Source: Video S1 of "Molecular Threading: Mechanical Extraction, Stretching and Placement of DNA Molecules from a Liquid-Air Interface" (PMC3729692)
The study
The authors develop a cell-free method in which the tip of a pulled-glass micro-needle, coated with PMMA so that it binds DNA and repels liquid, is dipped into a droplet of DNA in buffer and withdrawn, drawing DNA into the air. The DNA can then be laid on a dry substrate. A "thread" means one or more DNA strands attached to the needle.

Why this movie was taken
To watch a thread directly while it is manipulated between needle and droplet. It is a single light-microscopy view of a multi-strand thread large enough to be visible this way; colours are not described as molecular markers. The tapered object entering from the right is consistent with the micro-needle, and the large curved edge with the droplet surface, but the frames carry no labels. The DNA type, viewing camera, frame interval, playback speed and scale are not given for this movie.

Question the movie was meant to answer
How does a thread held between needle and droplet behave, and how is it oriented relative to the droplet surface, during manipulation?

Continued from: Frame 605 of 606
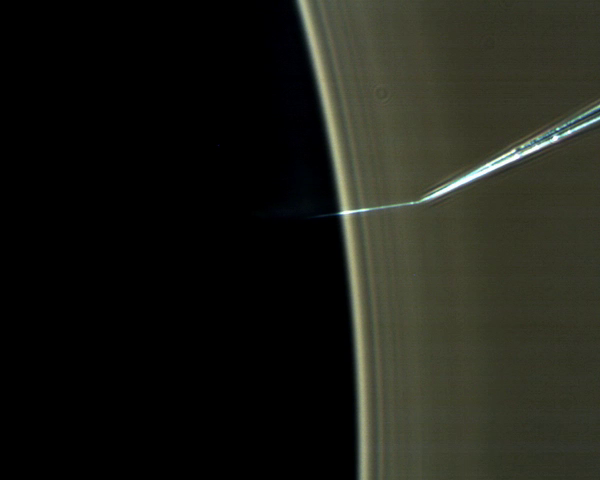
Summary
A multi-strand DNA thread hangs in air between a PMMA-coated needle tip, which holds it firmly, and a droplet surface, which grips it but lets its foot slide. No cells or enzymes act here; polymer tension, adhesion and interfacial forces probably do the work. Frame spacing is unknown, so times are frame numbers.

In frames 1-195 the needle carries the DNA along the droplet and back. The foot follows, and the thread's lean rises to about nine degrees and fades as the surface curves away and straightens. From about frame 187 the droplet moves instead, and the straight span shortens and lengthens without sagging, probably because DNA enters and leaves the liquid. Between frames 299 and 301, just after the foot brightens and thickens, the droplet end lets go and the DNA collapses into a short, stiff rod on the tip, which swings freely and shortens slightly. The liquid captures the rod abruptly between frames 331 and 333, and the retreating surface draws out a new thread from about frame 341. Through frame 605 that thread leans first one way, then the other, as the droplet's bulge passes.

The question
A held thread stays straight and apparently taut, its foot slides along the liquid, and it settles close to perpendicular to the local droplet surface. The movie answers this clearly for orientation in the viewed plane: the lean matches the local normal to within a fraction of a degree at rest and to one or two degrees during fast moves. Frames 23-25 argue against a pinned foot. Frames 61, 141 and 195 separate tracking of the local normal from a fixed direction, and frames 393-605 repeat this with the needle still and leans to both sides. The detached rod between frames 301 and 331 does not count.

The cause is answered only partly. Tension sliding the foot toward the shortest path fits, but force, depth and speed were not measured, and small lags could be missed.

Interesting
1. The DNA span lengthens and shortens repeatedly without slack (frames 141-257, 455-605), up to about threefold, so the droplet may store and return strands. I am fairly confident of exchange, but not of how much is stretching; the bright segment near the foot does not help, because its outer limit stays in place and it is probably lighting. Sparse fluorescent marks along the DNA would tell: feeding adds marks at the foot, while stretching spreads existing ones apart.

2. The detached DNA becomes a thicker, rigid rod (frame 301), and contact with liquid removes it within two frames, followed by a thinner thread. Capillarity and drying may pack the strands reversibly. The collapse and the abrupt recapture are clear; their mechanism is a guess, and the new thread may contain fresh DNA. Collapsing labelled DNA at different humidities, then rewetting it in DNA-free buffer, would test both.

3. The droplet end fails while the needle end visibly holds. The knot that gathers at the foot just before suggests that the strands may slip out of the liquid more easily than they leave PMMA, but they may break instead. Confidence is low from one event whose instant is not shown. A force-sensing needle, faster imaging and different DNA lengths could separate these.

